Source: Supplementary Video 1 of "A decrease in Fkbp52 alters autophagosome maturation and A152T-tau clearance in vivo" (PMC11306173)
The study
The authors made zebrafish mutants for fkbp4, the gene encoding the immunophilin Fkbp52, and test in living embryos whether Fkbp52 plays a role in axonal transport of endolysosomal vesicles, in autophagy and in removal of pathogenic Tau.

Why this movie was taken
It is the wild-type reference for the vesicle transport experiment; companion movies show fkbp4 mutants. A one-cell embryo was injected with a plasmid expressing Lamp1-mEGFP under the pan-neuronal HuC promoter, so only some neurons are labelled. Green marks Lamp1-positive vesicles (a mixed pool including lysosomes, late endosomes and autolysosomes) along axons in the spinal cord. The anaesthetised embryo, 48 h after fertilisation, was embedded in agarose and imaged by confocal microscopy (40x objective, 3x zoom). Single panel, lateral view, anterior left, dorsal up. One image every 650 ms, 120 frames, about 80 s in all. No clock or scale bar is visible in the first and last frames. White arrows or red arrowheads may mark vesicles picked out by the authors.

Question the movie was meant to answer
How do individual Lamp1-positive vesicles behave along a wild-type axon: do they move, in which direction and how fast?

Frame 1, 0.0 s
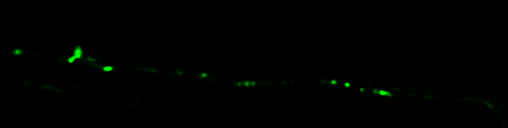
A spinal cord neuron is distributing its degradative organelles along a thin axon running the length of the body. Lamp1-mEGFP sits in the membrane of late endosomes, lysosomes and autolysosomes, so each punctum is one such organelle or an unresolved group. In axons generally, microtubules point their plus ends away from the cell body; kinesins carry these organelles outward, while dynein-dynactin returns them, with their cargo, toward the soma, where most degradation is completed. Many vesicles pause, reverse or stay docked. Fkbp52 has been reported to associate with dynein complexes and with Tau, a microtubule-binding protein, so its loss could plausibly alter this traffic; this wild-type axon sets the baseline.

At the start, the organelles are unevenly spread: separate puncta alternate with almost empty stretches, three small ones sit close together midway, and larger, brighter bodies lie both anteriorly and posteriorly. The irregular anterior body is probably several clustered organelles, perhaps at a branch or swelling. The oval ones could be clusters, tubular lysosomes or vesicles blurred by movement. Faint signal between puncta probably traces Lamp1 in the axonal membrane or in small carriers. No cell body is visible, so anterior or posterior movement cannot yet be called retrograde or anterograde.

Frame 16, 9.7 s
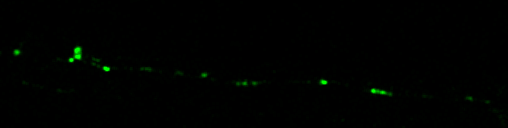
The axon is already moving Lamp1 organelles both ways, mostly anteriorly, while leaving others in place. Within the first 5 s a bright vesicle draws out of the oval anterior body, runs anteriorly and joins the irregular cluster, so that oval body held at least two organelles. In the posterior half, two separate vesicles travel anteriorly at different rates: the rear one catches up with the front one by about 5 s, pauses behind it, and by 9.7 s they appear as one brighter spot. This could be close docking, passing or fusion, and light microscopy at this resolution cannot say which. Farther posteriorly, a dim vesicle becomes distinct by 6.5 s and then runs anteriorly, faster than that pair. The small vesicle behind the pair goes the other way and merges into the large posterior body by about 2.5 s.

That large body shifts anteriorly, stalls around 5 s, then opens into a chain of puncta, supporting the idea that it was a cluster. Several vesicles stay put, probably tethered or with opposing motors balanced; the midway trio hardly moves until its middle member starts edging anteriorly near 9 s. Most runs are anterior, perhaps because dynein dominates if the soma lies anteriorly, but the posterior step shows that traffic is not one-way.

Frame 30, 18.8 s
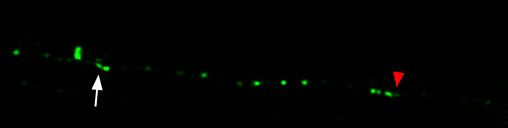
The axon is running longer traffic both ways. From about 11 s a vesicle draws out of the irregular anterior cluster and travels posteriorly, slowly at first and then faster, until it reaches a stationary vesicle (arrow). A dimmer one leaves the same cluster anteriorly, so this site exchanges organelles rather than just storing them. The dim posterior vesicle keeps running anteriorly, slowing only briefly near 15–16 s at a faint spot, and reaches the posterior chain (arrowhead), covering nearly twice the distance of the faster of the bright pair. The authors' legend calls the arrowed vesicle anterograde and the arrowhead one retrograde, which would put the unseen soma anteriorly.

The bright pair separates again by 13 s, and both members continue anteriorly, which argues against complete fusion and for close docking or passing. The middle member of the midway trio edges anteriorly until it touches its neighbour at about 11.7 s, then turns back posteriorly and by 17.5 s has joined the other neighbour as one brighter spot; a swap of partners at the contact is possible.

If the legend's directions hold, kinesin probably drives the posterior runs and dynein the anterior ones. Smooth runs probably reflect one motor team dominating, while creeping and turning back suggest motor competition or tethering.

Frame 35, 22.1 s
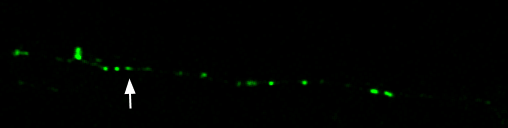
The axon lets moving organelles pass through docking sites and sometimes sets parked ones moving. The vesicle travelling posteriorly overlaps the stationary one for about a second. Three puncta then emerge: one stays behind, and two continue posteriorly, the dim leader (arrow) ahead of a brighter follower. The leader is probably the original traveller, since it is similarly dim and elongated, so the parked spot was probably at least two organelles. Its release could reflect a knock or tug from the passing vesicle, or simply motor engagement; the separation argues against complete fusion.

At the anterior end, another vesicle enters, moving quickly posteriorly, and meets a parked organelle, while the dim vesicle from the cluster approaches it from the other side. Midway, a bright vesicle moves steadily anteriorly at a slower pace, and the spot ahead of it stretches and partly resolves. The dim posterior runner merges with the posterior chain at 19.5 s and does not visibly emerge, so it has probably paused there.

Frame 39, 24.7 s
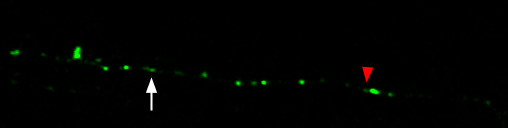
The axon is passing moving organelles through parked ones, and stops are often temporary. The dim leader (arrow) reaches a faint stationary vesicle by 23.4 s, overlaps it at 24.0 s and moves on, leaving it behind. Its brighter follower stops at about 23.4 s, so organelles released together do not share one motor state. At the anterior end, two vesicles seem to cross, one joining the parked organelle while the other continues posteriorly, which fits separate microtubule tracks.

Farther posteriorly, the rear body splits: one part moves anteriorly onto its neighbour and a dimmer part stays. From about 24 s a dim vesicle emerges anteriorly from that neighbour (arrowhead). It is probably the runner that entered at 19.5 s, supporting a pause of several seconds, though another chain member is possible.

Midway, the previously joined spot separates and one vesicle moves anteriorly into its neighbour. If it is the earlier creeper, it has reversed, as expected if opposing motors share one organelle.

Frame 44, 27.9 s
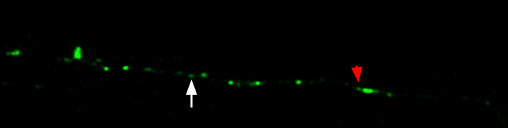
The axon sustains one long posterior run while most anterior traffic advances in short, slow steps. The leader (arrow) travels steadily, overlaps a second faint parked vesicle at about 26.6 s, slows slightly, then continues, leaving that vesicle in place. Repeated passing suggests that parked organelles leave free track, and the slowing could reflect crowding or a track switch. The posterior traveller near the anterior end instead slows as it nears the irregular cluster, where it meets a faint spot.

Farther posteriorly, the dim vesicle (arrowhead) moves clear of its chain until 26.0 s and then stalls, so its restart was brief. The bright body behind stretches and creeps toward it. Midway, one bright vesicle pulls anteriorly away from a dimmer partner, while others creep the same way, covering roughly a fifth of the leader's distance or less. Several neighbours stay fixed, ruling out tissue drift. The creeping organelles are probably dragged against tethers or opposing motors.

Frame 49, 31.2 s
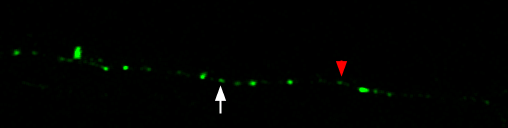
The axon lets organelles driven in opposite directions pass each other, and slow organelles can shift into fast runs. The leader (arrow) passes another parked vesicle by 29.2 s. Meanwhile a bright vesicle ahead of it, creeping anteriorly at first, speeds up to nearly the leader's pace. They overlap at 29.9 s and separate by 30.5 s, each keeping its direction, so they probably ride different microtubules. The leader then hardly moves, while the bright vesicle runs on to the parked one and overlaps it at 31.2 s. This acceleration shows that the earlier creep was a temporary state, perhaps ended by loss of a tether or of opposing motor pull.

The dim posterior vesicle (arrowhead) restarts, runs anteriorly past a faint spot and slows again by 31.2 s, so it alternates runs with pauses. The bright body behind it edges forward, then stalls.

At the anterior end, vesicles leave a parked organelle in both directions, consistent with another crossing; the parked organelle stays behind.

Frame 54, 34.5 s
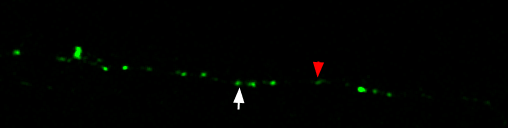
The axon keeps both directions of traffic running, and an organelle's pause need not change its direction. The leader (arrow) stays almost still until 32.5 s, then resumes its posterior run and overlaps a parked vesicle by 34.5 s. Its motors therefore probably stayed attached, or the same team rebound, after the hold.

The bright vesicle going the other way leaves the parked one behind at 31.8 s, slows briefly and continues anteriorly. The vesicle farther back, which had been creeping, now advances anteriorly without an obvious stop, at roughly half the leader's running pace. The dim posterior vesicle (arrowhead) restarts at once and moves slightly faster, up to a faint spot, where the two overlap. Such different rates along one axon suggest each organelle's own motors and load set its speed.

At the anterior end, a vesicle runs posteriorly at close to the leader's pace, then stops beside the irregular cluster, so this site also captures incoming organelles, at least briefly.

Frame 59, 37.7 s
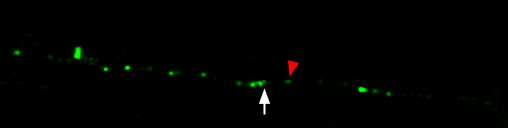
The axon again lets organelles driven in opposite directions slip past parked ones, but this time the oncoming traffic slows before they meet. The leader (arrow) leaves the parked vesicle behind at 35.1 s, passes into a brighter, nearly fixed one by 35.8 s and emerges posteriorly by about 37 s. There it runs up against the vesicle that had been advancing anteriorly, whose steps have shortened steadily since 34.5 s. That slowing could reflect crowding or growing opposing pull. By 37.7 s they overlap, so the leader's exact position is uncertain.

The dim posterior vesicle (arrowhead) hesitates briefly at the faint spot, then runs anteriorly at one of the fastest paces here, leaving that spot behind. Farther anteriorly, the bright vesicle overtakes a dim one and stalls just beyond it. At the irregular cluster, the recently stopped vesicle edges into its margin while a dim one moves away anteriorly, supporting capture and release at this site.

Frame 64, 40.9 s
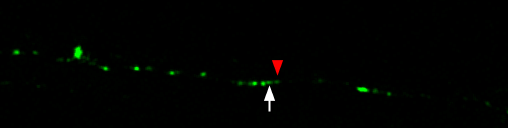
The axon briefly traps its longest posterior runner at an oncoming organelle, then releases it in the same direction. The leader (arrow) stays unresolved within the bright vesicle from 37.7 to 40.3 s, while that combined spot becomes brighter and rounder. At 40.9 s it probably reappears as a dim, elongated spot just posterior to a now smaller bright one. Such a hold of about 2.5 s, longer than most earlier crossings, could reflect crowding, a track switch or a transient tether; the separation argues against complete fusion.

The dim posterior vesicle (arrowhead) loses speed steadily and almost stops by 40.3 s, before touching the leader. Physical collision therefore seems unlikely to have started its slowing; motor competition or local crowding would fit better.

Elsewhere, a bright vesicle posterior to the irregular cluster creeps posteriorly, while the dim one released anteriorly speeds up toward a parked organelle. Several neighbours hold position, so motor activity remains organelle-specific.

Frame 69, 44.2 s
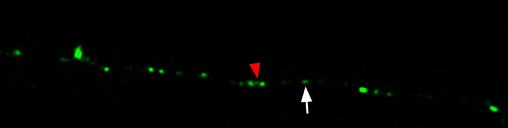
The axon lets its two tracked organelles pass in opposite directions. The leader (arrow) and the dim anterior-going vesicle (arrowhead) overlap as one brighter spot at 41.6 s, then separate by 42.2 s. Each probably keeps its direction, though their similar brightness cannot quite exclude both reversing. The leader, free of its hold, runs posteriorly without a stop, covering almost twice the other's distance. The anterior-going vesicle overlaps the nearly fixed bright one, lies slightly dorsal to it at 43.5 s, and emerges anteriorly by 44.2 s. That sideways offset supports separate tracks within the axon. Its near-stop before the crossing was temporary, and physical contact did not block it.

At the anterior end, the dim vesicle that had left the irregular cluster turns round at about 41 s, still well short of the parked organelle and with no resolved neighbour. It runs straight back posteriorly to the cluster's margin, so a switch between opposing motors on one carrier explains the turn better than a collision. At the posterior end, a large bright body enters and accelerates anteriorly, perhaps as more motors engage or a tether yields; bulk alone therefore does not immobilise a carrier. Farther anteriorly, one vesicle detaches from a dimmer, stationary partner and approaches another creeping posteriorly.

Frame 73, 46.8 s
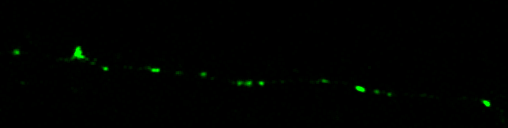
The axon sustains its longest posterior run past another parked organelle, while several anterior-going organelles slow or disappear into neighbours. The leader advances in every frame without an obvious stop, overlaps a faint vesicle at about 46.1 s and leaves faint signal behind by 46.8 s, so this encounter costs it little time.

The dim anterior-going vesicle joins the spot ahead of it at 44.9 s. By 46.8 s that spot has dimmed and the next one anteriorly has brightened, so it has probably slipped onward, though focus changes could contribute. The large posterior body takes shorter anterior steps; its brief acceleration has given way to creeping, perhaps from renewed tethering or opposing motor pull.

The converging anterior pair meets at 45.5 s and is partly resolved again by 46.1 s; whether they crossed or remain docked is unclear. At the irregular cluster, the dim posterior traveller reaches the base, and a bulge then appears on the posterior side. It may be passing through, which weakens the earlier capture reading.

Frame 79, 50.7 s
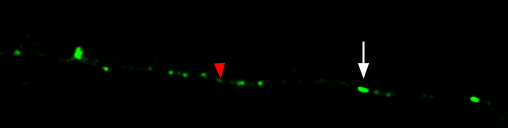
The axon slows its leading posterior runner as it reaches a much larger organelle, while the oncoming vesicle gets moving again. The leader (arrow) takes slightly shorter steps up to 48.7 s, then merges with the large body by 49.4 s. That body had already stretched anteriorly before contact, so it was probably shifting on its own or unpacking as a cluster. It then shortens and edges posteriorly with the leader unresolved inside, through docking or slow passage; fusion cannot be excluded.

The anterior-going vesicle (arrowhead) leaves its neighbours and gradually gains speed, clearing them by 50.0 s, which confirms its earlier slip onward.

Farther anteriorly, the converging pair moves posteriorly, leaving a faint spot behind, then splits at 49.4 s: one member stops and the other runs on. Simple crossing now seems unlikely; brief joint transport, with one partner reversing, fits better. At the irregular cluster, the bulge separates slightly but never departs, so capture remains plausible. The large posterior body still creeps anteriorly, leaving dim signal behind.

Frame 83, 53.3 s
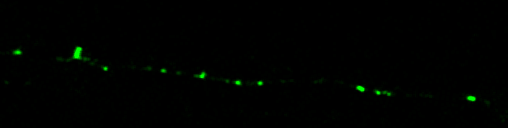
The axon briefly holds its posterior runner at the large organelle, then probably releases it in the same direction. By 51.3 s a compact punctum emerges posteriorly, most likely the leader, and reaches the next parked vesicle by 52.0 s. At 53.3 s a dim spot lies beyond a brighter one: either the leader has slipped past, or it has stopped and the parked vesicle has moved on. The large body meanwhile becomes two-lobed and edges anteriorly before compacting, so it probably contains at least two organelles, and complete fusion with the leader now looks unlikely.

The dim anterior-going vesicle runs steadily into a parked one just as the member that ran on from the split pair accelerates posteriorly into it. Dim signal on the anterior side at 53.3 s suggests the former is passing through. The other member drifts slightly posteriorly until 52.0 s, which brings it up beside a faint parked spot, then reverses and speeds up anteriorly. A switch between opposing motors carried on one organelle would fit that turn, but brief contact with the faint spot cannot be excluded as its trigger.

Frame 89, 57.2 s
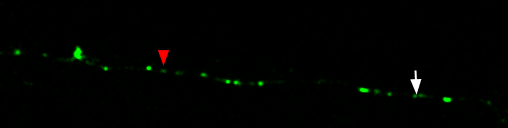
The axon moves two dim vesicles posteriorly in close tandem. The leader (arrow) separates from the parked vesicle at 53.9 s, so at 53.3 s it was probably still there, and the dim spot beyond was another posterior traveller. Both pass the next stationary vesicle, which stays behind. From 55.9 s they keep nearly constant spacing, suggesting similar motor output or a loose link. The large posterior body, previously creeping, now runs anteriorly toward them at about two-thirds of the leader's pace.

The dim anterior-going vesicle (arrowhead) clears the parked organelle, confirming its passage, then passes another about as fast as the leader. The opposing member of the split pair also emerges and continues posteriorly, more slowly, toward a parked vesicle. Its former partner decelerates and stops by 55.9 s where a faint spot lay, probably docking there. At the anterior end, another vesicle that had just entered from farther anteriorly passes through a parked organelle, which stays behind, and runs posteriorly toward the irregular cluster.

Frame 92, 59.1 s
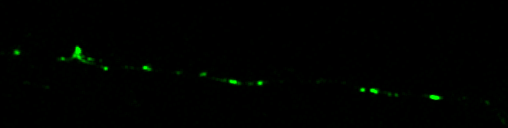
The axon brings its posterior-going tandem up against the large body coming the other way. The leader holds its pace until 58.5 s, but its partner slows on reaching that body, and by 59.1 s neither is separately resolved. The large body keeps advancing anteriorly, apparently faster as they overlap. Oncoming carriers therefore do not stop it, although the merged signal makes its exact speed uncertain.

The other large body, which held the leader earlier, unpacks: one organelle stays while a brighter one runs posteriorly to its dim neighbour. This confirms that it was a cluster, and its members can engage motors independently.

The irregular anterior cluster broadens at its base, then releases a punctum posteriorly, while the vesicle approaching anteriorly slows beside it. Release comes before the newcomer arrives, so a collision did not trigger it. The dim anterior-going vesicle reaches the recently stopped bright one, and the two now overlap. Midway, the slower posterior traveller joins a parked vesicle; docking or passage remain possible.

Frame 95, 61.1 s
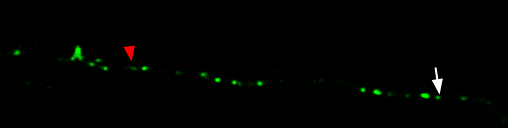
The axon lets its posterior-going tandem pass the large oncoming body, and the two come out one after the other. The partner emerges by 59.8 s and runs on posteriorly; the leader (arrow) follows at 60.4 s but then advances only slowly, so their spacing widens. That weakens the loose-link idea and suggests each carries its own motors, with the leader held longer by crowding or a track switch. The large body keeps moving anteriorly throughout, so their release in the original order argues against fusion and for neighbouring tracks.

The dim anterior-going vesicle (arrowhead) stretches out of the bright parked organelle and is separate by 61.1 s. Midway, a bright vesicle leaves a parked group anteriorly, in shortening steps, showing that this elongated spot held several organelles. At the irregular cluster, the incoming vesicle slows into the base while two puncta advance posteriorly along slightly offset paths, consistent with a site of exchange. Farther posteriorly, a dim vesicle moves away from the recently unpacked cluster.

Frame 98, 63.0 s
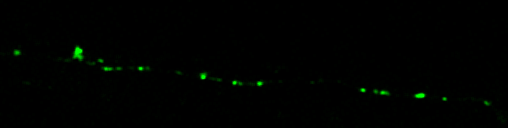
The axon restarts its stalled leader without a new collision. The leader (arrow) barely moves until 62.4 s, then advances posteriorly by 63.0 s. The large body has already separated from it, so crowding alone cannot explain the whole pause; a lingering tether or slow motor re-engagement is plausible. Its former partner runs throughout and overlaps the parked vesicle ahead by 63.0 s, confirming independent motion. The large body, by contrast, falls back to creeping anteriorly.

The dim anterior-going vesicle (arrowhead) gains speed after leaving the bright parked organelle, which itself edges anteriorly by 63.0 s and exposes a dim partner behind. Oncoming, one punctum released near the irregular cluster runs posteriorly into the next vesicle, and their joint spot stretches; the more dorsal punctum nearly stops. Midway, the bright vesicle keeps moving anteriorly into a parked one. The unpacked posterior cluster splits again: a dim part stays and the bright one moves posteriorly, supporting separate motor control of its members.

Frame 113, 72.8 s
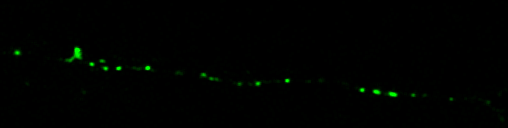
The axon turns its leading posterior runner back. The leader slows, holds at about 64–65 s, then runs anteriorly with no resolved neighbour beside it, which fits a switch between opposing motors on one carrier. At 67.6 s it overlaps a vesicle about half as bright that has come posteriorly past the large body. The brighter spot leaves anteriorly and the dimmer one posteriorly, so they passed each other. The leader stalls by about 71.5 s, and the dimmer vesicle parks close to where the leader turned.

Another reversal does involve contact: a bright vesicle moves anteriorly from its dim partner, slows, overlaps a parked organelle from about 69.5 to 71.5 s, then moves back posteriorly without fusing.

The dim anterior-going vesicle (arrowhead at 67.6 s) passes the parked group and reaches the irregular cluster. By 69.5 s a brighter punctum sits just posterior and stays; the base had bulged beforehand, so exchange is likelier than reversal.

Midway, one bright vesicle runs anteriorly, passing a faster dim one going posteriorly, then stops at a parked spot. Another speeds up posteriorly through a parked neighbour. The large body advances anteriorly until about 69.5 s, then halts beside its neighbours.

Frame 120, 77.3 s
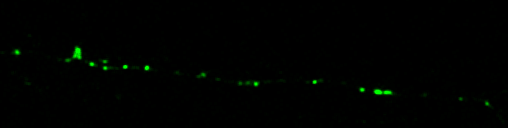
The axon lets even its bulkiest organelles slip past one another. The large bright body moves anteriorly as the next body anterior to it edges posteriorly. They merge by 74.1 s, compact by 76.0 s and separate into two by 77.3 s. The bigger, brighter body now lies anteriorly, so they probably swapped places, though a rebound after docking is possible. Dim signal left at the anterior site suggests that body was a group. The former posterior leader, paused behind them, restarts anteriorly and slows into the posterior body, so it has kept its new direction through a stop.

Midway, two dim vesicles overlap at 73.4 s and part. The posterior-going one joins a parked vesicle, and a spot emerges beyond it by 77.3 s; the slower anterior-going one reaches another, which then extends anteriorly. The fast bright posterior runner decelerates and stalls after 75.4 s near a dim spot, while the recently reversed bright vesicle also stalls.

Farther posteriorly, the vesicle that had passed the leader leaves its stop and resumes posteriorly while another enters running anteriorly, well apart, so contact did not trigger its restart.

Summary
The wild-type axon keeps Lamp1 organelles moving both ways past others that stay parked. At 0 s they are unevenly spread. The traveller tracked posteriorly (arrow) leaves a parked spot by about 22 s. It then passes parked and oncoming organelles, with a hold near 38–40 s and a slowdown near 61–62 s, and turns back anteriorly at about 65 s. The dim vesicle tracked anteriorly (arrowhead) alternates runs and pauses, passes the leader near 42 s, and reaches the irregular anterior cluster by about 67–70 s. Large bodies creep, run and unpack (around 58–59 s), and two probably swap places at 74–77 s. Some vesicles reverse with no resolved neighbour, near 41 s and 65 s; others turn beside or overlapping a parked organelle, near 52–53 s and 71–72 s.

In axons generally, kinesins drive outward and dynein drives inward transport along microtubules. Opposing motors on each organelle, tethering and local crowding could explain this stop-and-go traffic, but neither motors nor microtubules are labelled. Neighbours that hold position rule out tissue drift.

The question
The movie answers mostly. Vesicles clearly move, pause or stay parked, and they travel both anteriorly and posteriorly, as the 27.9, 44.2 and 57.2 s frames show. Between the first and last of these, the leader covers about 44% of the imaged length and the anterior-going vesicle about 38%, pauses included. If the field is about 70–100 µm wide (my guess from the magnification), these net rates are roughly 1.0–1.5 and 0.9–1.3 µm/s, and the fastest runs about 1.6–2.3 µm/s. For comparison, Lamp1 organelles in mouse cortical axons average 2.37 µm/s anterograde and 1.48 µm/s retrograde (PMC9718525). Without a scale bar mine are only estimates, and identities are inferred through overlaps. No soma is visible; the authors' legend calls the posterior-going arrowed vesicle anterograde and the arrowhead vesicle retrograde, so the soma presumably lies anteriorly. One axon cannot show variation or any effect of Fkbp52; the single fkbp4 heterozygous and homozygous companion movies also show traffic both ways, so any effect needs counts over many axons.

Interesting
First, parked organelles rarely block travellers, and sideways offsets appear during crossings (43.5 s). Organelles could use neighbouring microtubules. I am fairly sure of passing, less sure of separate tracks. Super-resolution or fast two-colour imaging of sparsely photoconverted vesicles with labelled microtubules would test this.

Second, the irregular anterior cluster persists while vesicles leave and arrive on both sides. It could be an exchange site at a branch or swelling, or a local store of degradative organelles. Exchange is likely, function unknown. Membrane labelling, photoconversion of the cluster, and pH or cathepsin reporters would show its anatomy, turnover and degradative activity.

Third, vesicles restart or reverse without visible contact, including the authors' own tracked posterior runner, and members of a cluster move independently. Motor switching on each organelle could explain this; I am fairly sure of the behaviour and unsure of the cause, since dim partners may be missed. A run tracked for less than its full course would be counted in one direction only. Co-imaging Lamp1 with tagged dynein or kinesin, with acute motor inhibition, would test the cause.

